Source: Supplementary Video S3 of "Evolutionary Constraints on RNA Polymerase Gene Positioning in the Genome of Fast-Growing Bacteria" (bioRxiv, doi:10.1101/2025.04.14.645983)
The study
The authors work with Vibrio cholerae, a fast-growing bacterium with two chromosomes. They move the rplKAJL-rpoBC locus, which encodes the RNA polymerase β and β' subunits and some ribosomal proteins, from its native site near the replication origin of chromosome 1 to other sites, and compare these otherwise isogenic strains ("movants") with the parental strain.

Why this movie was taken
Growth curves measure optical density only, so the authors also filmed live cells of the parental strain and three movants. This movie shows movant Tnp+1120, with the locus moved to the terminus region of chromosome 1. Cells were grown in LB, diluted, sealed in an LB-agar layer and filmed at 37°C with a 60X objective. Single panel, greyscale transmitted light, no fluorescent marker. One frame every 2 min; the printed clock runs from 0 to 110 min. Focus was adjusted by hand between acquisitions. Scale bar 5 µm.

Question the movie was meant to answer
How do individual cells of this strain behave over time on rich medium, in shape, growth, division and survival?

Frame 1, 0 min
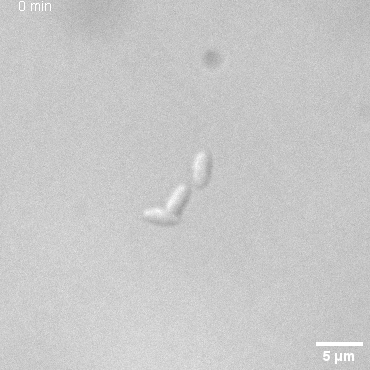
These are live *Vibrio cholerae*, rods that elongate by inserting new peptidoglycan along the side wall and divide by building a septum near midcell. How fast they can do this in LB depends largely on making ribosomes and RNA polymerase. In fast-growing bacteria, replication rounds overlap, so genes near the origin are present in more copies than genes near the terminus. The rplKAJL-rpoBC locus normally benefits from that position; in this movant it lies in the terminus region and should lose the extra dosage, although its sequence is intact. The locus is autoregulated in other bacteria, which might partly compensate. The movie tests whether the relocation alters elongation, division timing, shape or survival in single cells, which optical density cannot separate; gene dosage itself is not visible here.

At the start, three short rods lie in the agar, each about 4 µm long, with smooth, intact outlines and no obvious midcell constriction. None is filamentous or lysed. Two meet at their poles in a V, probably sisters from a recent division, though chance contact is possible; the third lies just beyond the free pole of one of them and looks somewhat broader. Viability and growth rate cannot be judged from one frame.

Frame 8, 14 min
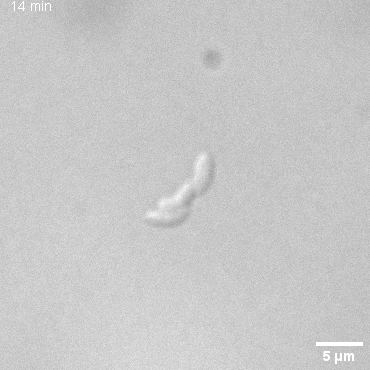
All three cells are alive and growing, but none has clearly completed a division. Each rod lengthens from about 4 to nearly 5 µm with little change in width, as expected when new wall is inserted along the sides under turgor. A gain of roughly 20% in 14 min is modest for *V. cholerae*, which can double in about 20 min in rich medium. Reduced RNA polymerase and ribosome supply could explain this, but so could recovery from dilution and mounting; the parental strain is needed to decide.

Growth in the confining agar also rearranges the group. The middle cell closes its gap with the upper one and, from about 8 min, its other pole slides back along the lower cell, so the V becomes a partly side-by-side pair. The upper and lower rods appear more curved, probably from contact forces plus the species' natural curvature. By 12–14 min the middle cell has a notch partway along, possibly an early septum, though bending or overlap could look similar.

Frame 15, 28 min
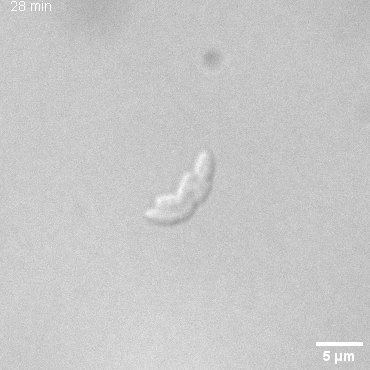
The cells are moving from elongation into their first divisions, while growth still fills the space between them. The middle cell's notch sharpens into a fixed kink by about 20 min, and its upper half pivots to lie beside the upper cell. This favours the earlier idea of a septum over simple bending: two daughters hinged at a weakened midcell probably buckle as they push on their neighbours, although complete separation is not resolved. The upper cell, roughly 6 µm long, narrows near its middle from about 24 min, consistent with FtsZ-directed septum formation and wall constriction. The lower cell shows no clear constriction and lengthens along its curve until it reaches the upper cell's lower pole.

The group thickens into a crescent but its overall span barely increases, so its span underestimates growth. Division is therefore working in this movant, slightly out of step among cells, with no lysis or filamentation. Whether its timing is delayed requires the parental movie.

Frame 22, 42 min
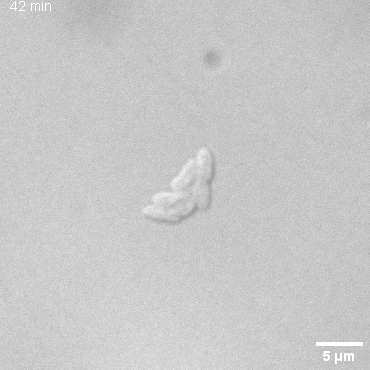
The first round of division is finishing, and the daughters are starting to behave as separate rods. The upper cell's constriction deepens into a clear notch, and by 40–42 min its lower half has swung outward so that its pole projects free of the lower cell. Such hinging suggests that the septum is largely split, probably by hydrolases cleaving the shared peptidoglycan, though complete separation is not resolved. The middle cell's two halves draw apart across a deepening cleft, strengthening the earlier case for division. The lower cell, the laggard, shows a first faint break in its outer margin near midcell at about 30 min; a bend there is visible by 34 min and a distinct corner by 38 min. This is consistent with a late septum or with buckling under its neighbours' pressure.

The daughters slide alongside one another, so the crescent widens into a compact cluster while its span hardly changes. Distinguishable daughters are roughly 3.5 µm long, near the starting size, so growth and division appear coupled. No cell lyses or filaments. About one division in 42 min seems slow, but recovery from mounting and unknown starting ages prevent blaming gene position.

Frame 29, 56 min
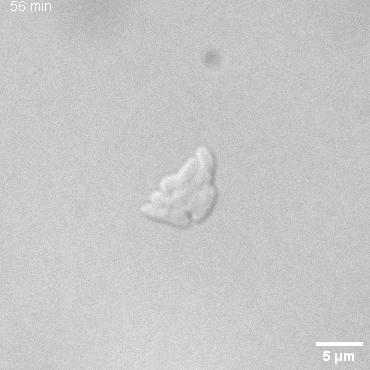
The third founder, the laggard, now appears to divide, bringing all three lineages through a first division. The lower cell's angular midpoint sharpens into a break at about 46–48 min; its outer half projects a distinct new pole while the other half lies turned inward. This favours a late septum over simple buckling, though the split itself is not resolved.

The daughters keep elongating. The upper cell's lower daughter lengthens to about 4 µm and bows around the cluster's outer side, while neighbours slide past one another, leaving staggered poles on the opposite side. Growth in the confining agar thus turns the crescent into a wedge-shaped microcolony. The small gap beside the laggard's new pole is probably trapped agar between poles, not a lysed cell.

The cluster's area rises by roughly a third, so biomass is accumulating, perhaps faster than initially, although gaps and focus blur that estimate. No cell lyses or filaments, but second-round septa cannot be assigned confidently.

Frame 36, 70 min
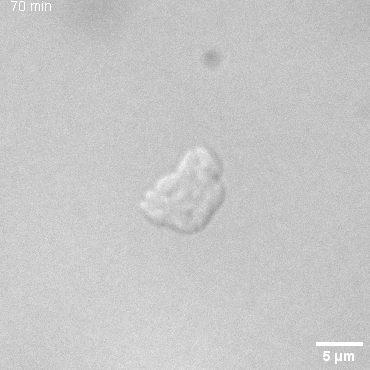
The founders' descendants keep adding mass, and the group packs into a denser microcolony. Its footprint grows by nearly 30% in 14 min, mainly by broadening, as the rods lengthen and probably slide past one another in the confining agar. The gap beside the laggard's new pole closes at the colony margin by about 60 min, leaving only a small internal pit. This supports the earlier reading of a space between intact poles, not a lysed cell.

The upper end changes from one narrow pole to a blunt tip about two cells wide, probably because a daughter of the middle cell has slid up beside the upper cell's upper daughter. The notch on the outer flank, which sharpens from about 64 min, is not a new septum. It lies where the upper cell first constricted and has persisted since, so it marks the junction between that cell's two daughters, now offset sideways. Farther down, the margin of the lower of these daughters begins to kink near its middle by 68–70 min, possibly the first sign of a second-round septum, though bending under pressure could do the same. If cells are beginning to overlap in depth, footprint underestimates biomass. No filament or lysed cell is evident, so this movant sustains growth despite the relocated locus.

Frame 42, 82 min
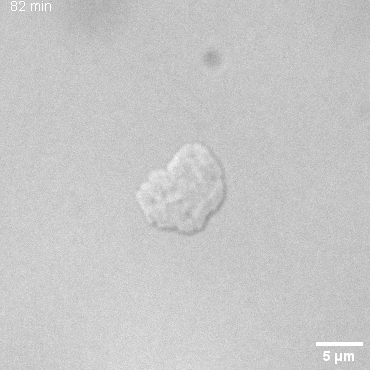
The microcolony keeps growing, but it now spreads by filling its own recesses more than by lengthening. Its footprint rises by about 15% in 12 min while its longest diameter gains less than 0.5 µm and its narrowest about 1 µm, so the wedge becomes a rounder, two-lobed cluster. Elongating cells probably push one another into the nearest free space against the agar. The notch on the upper outer flank, the junction between the upper founder's two daughters, fades from about 76 min and is bridged at the margin by 80–82 min, leaving a dark pit just inside. Growing neighbours have probably closed over the gap between the two poles.

The indentation lower on the outer flank, faint at 70 min, becomes distinct by 78–82 min. It began near the middle of that founder's lower daughter, so a second-round division there is the likeliest cause, roughly 40 min after the first; buckling cannot be excluded and no septum is resolved.

On the opposite side, the tapered group swells into a scalloped lobe, mostly from 78 min, as the cleft separating it from the upper cells sharpens. Several short, rounded ends now line this edge and the lower margin. Further divisions would produce such poles, but tilting or stacked cells could too. No filament or obvious lysis is visible, though crowding could hide a single dead cell.

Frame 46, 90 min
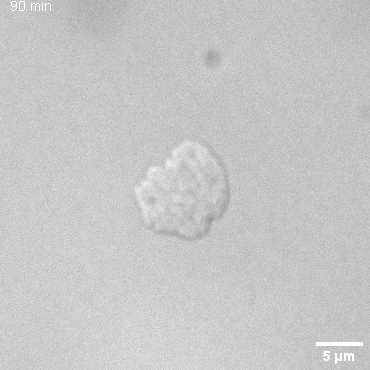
The microcolony keeps adding mass, and its rods now push outward around most of the margin. Its footprint rises by roughly 18% in 8 min, with both length and width increasing by at least 0.5 µm. That is short of a 20-min doubling, which would add about a third, but the interval is brief and cells stacked in depth would hide part of the growth, so this is not a growth rate for the strain.

The cells on the outer flank bow farther into the agar, and the indentation below them deepens from 84 min until a rounded pole overhangs it. Because it began near the middle of one daughter of the upper founder, this pole is probably a new one left by a second-round division, now pushed past its sister by elongation. An older cell end sliding over a neighbour remains possible.

On the opposite side, the cleft between the lobes becomes shallower as its smooth upper edge turns into a row of short, rounded ends, clearest at 88–90 min. These fit further division into short rods, or tilted cells seen end-on. No filament or lysed cell is evident.

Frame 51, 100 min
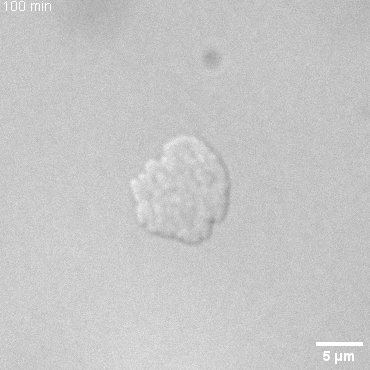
The microcolony is still growing, but expansion is now uneven around its margin. Its footprint rises by 15–20% in 10 min, with about 1 µm added in length and less in width. The smooth outer flank hardly advances sideways, while both ends and the opposite, scalloped side push into the agar. Rods on the flank probably lie along the margin and extend it lengthwise, whereas cells ending at the scalloped side push their poles outward.

The upper lobe becomes broader and blunter, mostly after 94 min, and a new shallow notch breaks the lower part of the scalloped side. Both fit more rods reaching the edge, through division or sliding; no individual septum can be followed. The overhang on the outer flank persists without clearly deepening, as expected of a settled junction between two poles.

The dark pit near the scalloped tip fades from about 96 min, probably as cells fill or cover it, although focus could contribute. No filament or lysed cell is evident. The movant sustains growth, but stacking still hides its true rate.

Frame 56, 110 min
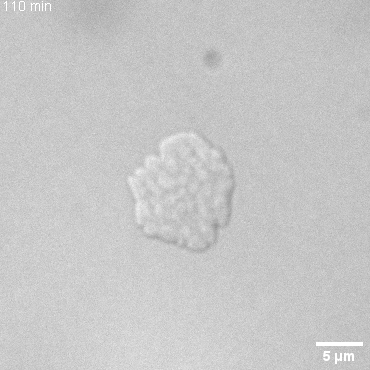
The microcolony is still gaining mass at the end of the movie, and the outer flank now joins the expansion. The footprint rises by nearly 20% in 10 min, similar to the previous interval, with about 1 µm added in length and slightly less in width. The lower lobe pushes farthest into the agar.

From about 104–106 min the once smooth outer flank becomes angular, with shallow notches at its upper shoulder and midway down that persist to 110 min. Rods lying along this margin have probably divided, and their daughters bend apart at the new poles. Compressed rods could also buckle or slide, and no septum is resolved. The overhang below persists as a cell junction. The interior shows rounded patches about a cell width across and few full-length rod outlines, as tilted, stacked or very short cells would.

Over 110 min, three rods have become a colony about 13 by 11.5 µm, roughly a sixfold larger footprint. That is about 2.6 doublings of area, more in mass if cells are stacked. No filament or lysed cell is evident. This movant therefore stays viable and divides with its polymerase genes near the terminus; any growth cost needs the parental movie.

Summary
*Vibrio cholerae* rods elongate by adding side-wall peptidoglycan and divide at septa, a cycle paced in LB largely by ribosome and RNA polymerase supply. Here the rplKAJL-rpoBC locus lies near the terminus, where its copy number should be lower; dosage was not visible. Three rods of about 4 µm lengthened by roughly 20% by 14 min. Constrictions or kinks consistent with septa appeared by 20–28 min in two cells and from 30–34 min in the third. By about 48 min all three founders had probably divided. From 42 to 70 min the daughters lengthened and slid together in the confining agar, turning a crescent into a wedge-shaped microcolony. At 68–82 min one daughter of the upper founder probably began a second division, seen as an indentation near its middle. The colony then rounded up, with short cell ends lining one side by 90 min, and reached about 13 by 11.5 µm at 110 min. Footprint rose about sixfold, or about 2.6 doublings, more in mass if cells stacked.

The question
The movie answers this partly. Survival and shape are clearest: the three founders grow (0–28 min), and no filament or lysed cell is evident through 110 min, although crowding could hide a single dead cell. First divisions are well supported at 20–48 min, but complete septation is never resolved. After about 56 min most cells cannot be followed, so later division times, cell lengths and cell counts are lost. The footprint doubles about every 40–45 min, at much the same pace before and after 42 min, so neither a long initial lag nor late stacking explains it alone. In the study's parental movie two isolated microcolonies double in about 28–33 min, if its unreadable clock also steps by 2 min, and one colony of movant Tnp+35 does so in about 29–32 min. Growth here is therefore slower, in the direction expected from lower polymerase gene dosage and like the distance-dependent slowing reported when the S10 ribosomal protein locus is moved [PMC4395360]. But it is a single cluster in one field, so local agar, depth or temperature could also explain it.

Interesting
First, the founders divided out of step. Signs of a septum began up to 20 min apart, at 10–14 min in the middle cell and 30–34 min in the lower, yet visible separation differed by only about 6–8 min (40–42 against 46–48 min). Different starting ages explain this most simply; variable polymerase supply could contribute. The order is moderately certain. Tracking many lineages in parent and movant, with an FtsZ reporter and origin and terminus labels, would test it.

Second, ends lining the scalloped side look short and round from about 82–90 min, and the interior becomes finely mottled by 110 min. The parental and Tnp+35 microcolonies instead still show rods lying flat in rows late in their movies. Cells here may be tilting upright, stacking, or dividing at smaller size. In *E. coli* under agarose, a second layer forms under compression and slows the spread of area [PMC4208374]; no such slowing is seen here, so an abrupt switch to a second layer is less likely than gradual tilting or growth at several depths. The texture difference is clear, its cause uncertain. Confocal stacks with a membrane dye would separate these, as would varying agar stiffness.

Third, at 90–100 min the colony lengthened while its smooth outer flank hardly advanced, then that flank became notched after 104 min. Aligned rods may direct expansion along their axes until division or buckling disrupts them. This is a tentative reading from one colony. Segmenting fluorescent cells and comparing orientation with local expansion would test it.

